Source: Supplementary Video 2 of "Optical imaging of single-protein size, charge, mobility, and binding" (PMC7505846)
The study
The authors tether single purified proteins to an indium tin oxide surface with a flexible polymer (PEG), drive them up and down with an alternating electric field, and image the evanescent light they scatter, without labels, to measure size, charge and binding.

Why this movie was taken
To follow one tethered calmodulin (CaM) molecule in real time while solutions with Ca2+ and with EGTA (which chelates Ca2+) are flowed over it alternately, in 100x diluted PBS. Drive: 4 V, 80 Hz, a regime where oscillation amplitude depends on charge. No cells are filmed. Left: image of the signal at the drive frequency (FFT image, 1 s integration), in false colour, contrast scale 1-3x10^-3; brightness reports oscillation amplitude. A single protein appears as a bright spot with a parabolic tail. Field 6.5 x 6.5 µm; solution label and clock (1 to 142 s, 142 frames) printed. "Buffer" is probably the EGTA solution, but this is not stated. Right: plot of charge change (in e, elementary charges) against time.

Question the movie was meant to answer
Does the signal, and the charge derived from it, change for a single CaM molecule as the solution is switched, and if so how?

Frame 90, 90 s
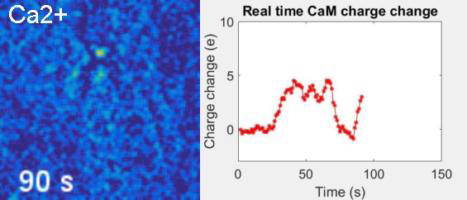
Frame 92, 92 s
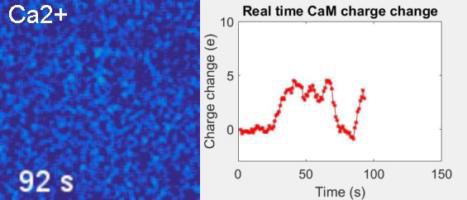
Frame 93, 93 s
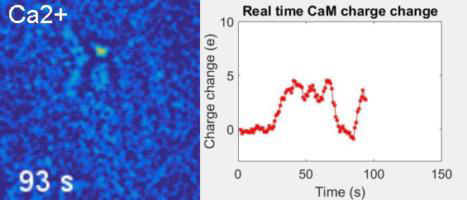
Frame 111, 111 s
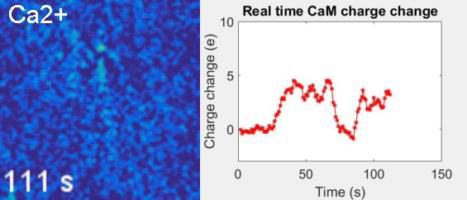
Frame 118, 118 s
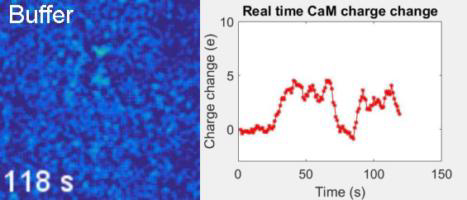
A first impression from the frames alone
Charge maxima in calcium may be one-second image fades spread backward in time by the analysis, not extra calcium loading. Seen: the derived charge peaks near +3.6 e at 91 s and +4.1 e at 112 s. Each peak comes 1-3 s before a second in which the molecule's pattern almost vanishes (92 s, 115 s), and the charge then falls. The first exposure looks similar: a plateau near +4.5 e at 64-67 s comes before the weak image at 69 s, and the level near +4 e at 45 s comes before the fade at 48 s. The trace also leads the image at the switches by a few seconds. Inference: if each charge value averages over later frames, a dark frame would raise the apparent charge before it appears and release it afterward. Part of the calcium-level structure, including the apparent overshoot at 91 s, would then come from dropouts. The 48 s case fits a forward-looking window better than a centred one, and the smoothing method is not given.

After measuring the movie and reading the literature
Plotted charge runs ahead of the molecule's image
In a movie of one calmodulin molecule, the plotted charge changes one to four seconds before the picture at all four solution changes, so one-second image blackouts near those changes may inflate two apparent charge peaks, but this cannot be separated from a timing mismatch or from the solution changes themselves.

Calcium binding lowers calmodulin's net negative charge, so the tethered molecule swings less and its image dims. Do the charge maxima at 91 and 112 s mean extra calcium, or image blackouts leaking backward in time?

First, the limits. The raw 80 Hz frames are unavailable, so the decisive test cannot be run. And in the 58 seconds more than 8 s from a solution switch, a centred window fits at least as well as a forward one (R2 0.913 against 0.890), which counts against a constant forward average.

The observation is real. Charge peaks at +3.5 e (91 s) and +4.05 e (112 s), and the pattern nearly vanishes at 92 and 115 s, more weakly at 117 s, while background changes little. The 48 and 69 s fades show in the wide pattern but not in the bright spot.

The plot leads the image at 4 of 4 switches, by about 1 to 4 s, and at 0 of 2 calcium plateaus. Charge has risen 1.3 and 1.9 e before the spot dims at the two calcium entries. Over the whole trace, free lags fall from one frame before to five after, and synthetic windows are recovered. This beats a centred three-frame window, but hardly beats a three-frame window shifted by 2 s. In Supplementary Video 1 plot and image agree at lag 0.

Do blackouts make the peaks? Unsettled. A fade term improves the fit with a forward window (p about 0.003), and 3 of 4 fades are individually exceptional. Those three are the ones within 4 s of a switch, so exchange itself may cause both effects. The independent case, 48 s, fails: its amplitude is ordinary (p 0.19) and charge drops before it. With the spot region that best reproduces the plot, blackouts account for only 0.25 e at 91 s and 0.5 e at 112 s, against up to about 1 e in the free fit. Removing the free-fit term over-corrects at 91 s. Extra calcium loading is nevertheless doubtful at 91 s, because the spot is then brighter than in the later plateau.

The source plots this trace in Fig. 3d and states three-point smoothing, which the first reader lacked; its alignment is not given, and I found no mention of fades or lead.

Verdict: most likely a synchronisation or smoothing effect in one trace. Seen: peaks, fades and lead at switches. Untested: mechanism, cause of the fades, and size of their effect. The calcium-dependent change of level stands; its fine structure should not be read as binding steps.

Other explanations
1. Time-base mismatch (short window shifted about 2 s): 0.4. For: shifted 3-frame window R2 0.847; Fig. 3d shades the first calcium exposure 27-66 s while the movie labels it 30-68 s. Against: the second exposure agrees (88-116 s), and plateau 1 has lag 0.
2. Centred 3-point smoothing in register, as the caption suggests: 0.1 for the whole trace. For: fits well away from switches (R2 0.890). Against: poorest fit over the whole trace apart from trailing windows, and cannot start a charge rise 4-5 s before any image change.
3. Real extra calcium loading: 0.15 for most of either peak. Against: at 91 s the spot (1.72) is brighter than in the later plateau (about 1.3), opposite to greater charge loss. The third panel of Supp. Fig. 6b, with similar switch times, has no comparable peaks at 91 or 112 s, though it also rises before 66 s; whether it is the same run is unknown.
4. Solution exchange disturbing drive, interface or optics, producing fades and charge steps together: 0.35 as the source of the fades. For: 3 of 4 fade events within 4 s of a switch. Against: 48 s. This confounds every fade-to-charge association above.
5. ROI, reference-region or drift mismatch: contributes to residuals after 95 s; the spot moves 3-4 display pixels by the end.
Rivals overlap and do not sum to 1.

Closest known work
Nearest opened: PMC7505846 (source): same trace and stated 3-point smoothing. What is left: the fades and the plot's lead at switches are not mentioned in what I read.
PMC7747464 (opened at passages): tethered oscillating particles, FFT over one second, ROI mean and background region. Same style of processing; measures phase, and no lead or smoothing artefact in passages read.
PMC9051210 (opened at passages): single-protein evanescent imaging; no match on smoothing or calmodulin.
PMC12244800 (search abstract only): iterated moving-average filters; general method.
PMC9574923 (search abstract only): finite time resolution alters apparent transition times; same caution, different mechanism.

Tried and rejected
First digitisation (right-edge columns) blurred peaks by about 0.3 e; replaced by frame differences.
Entry/exit step test: p 0.004 but best entry 7 s with near ties and fades beside switches; not relied on.
Holding out fade windows: rms 0.86 e with fades kept, 1.01 e masked. Clear gain in 2 of 4 events (92, 115 s), about none at 48 s (0.64 v 0.66) or 69 s (0.89 v 0.89); positive residuals remain in all 4.
Free fade amplitudes (0.5, 0.7, 1.5, 1.0 e) exceed what the spot ROI gives (0.0-0.26 e). Not reconciled; the display is clipped at 1e-3 and the authors' spatial filter and reference region may differ.
Removing the fade term over-corrects at 91 s (mean excess +0.53 to -0.62 e) and leaves 0.55 of 0.83 e at 45 s.
Plateau lags 0 and about -5 s, and away-from-switch fits, oppose a constant forward window.
Difference autocorrelation identified no clean 3- or 7-point box. Pixel-wide cross-validated regression also peaked at +2 s. Many windows were scanned; p values are not corrected for all choices, and bootstraps reuse one trace.

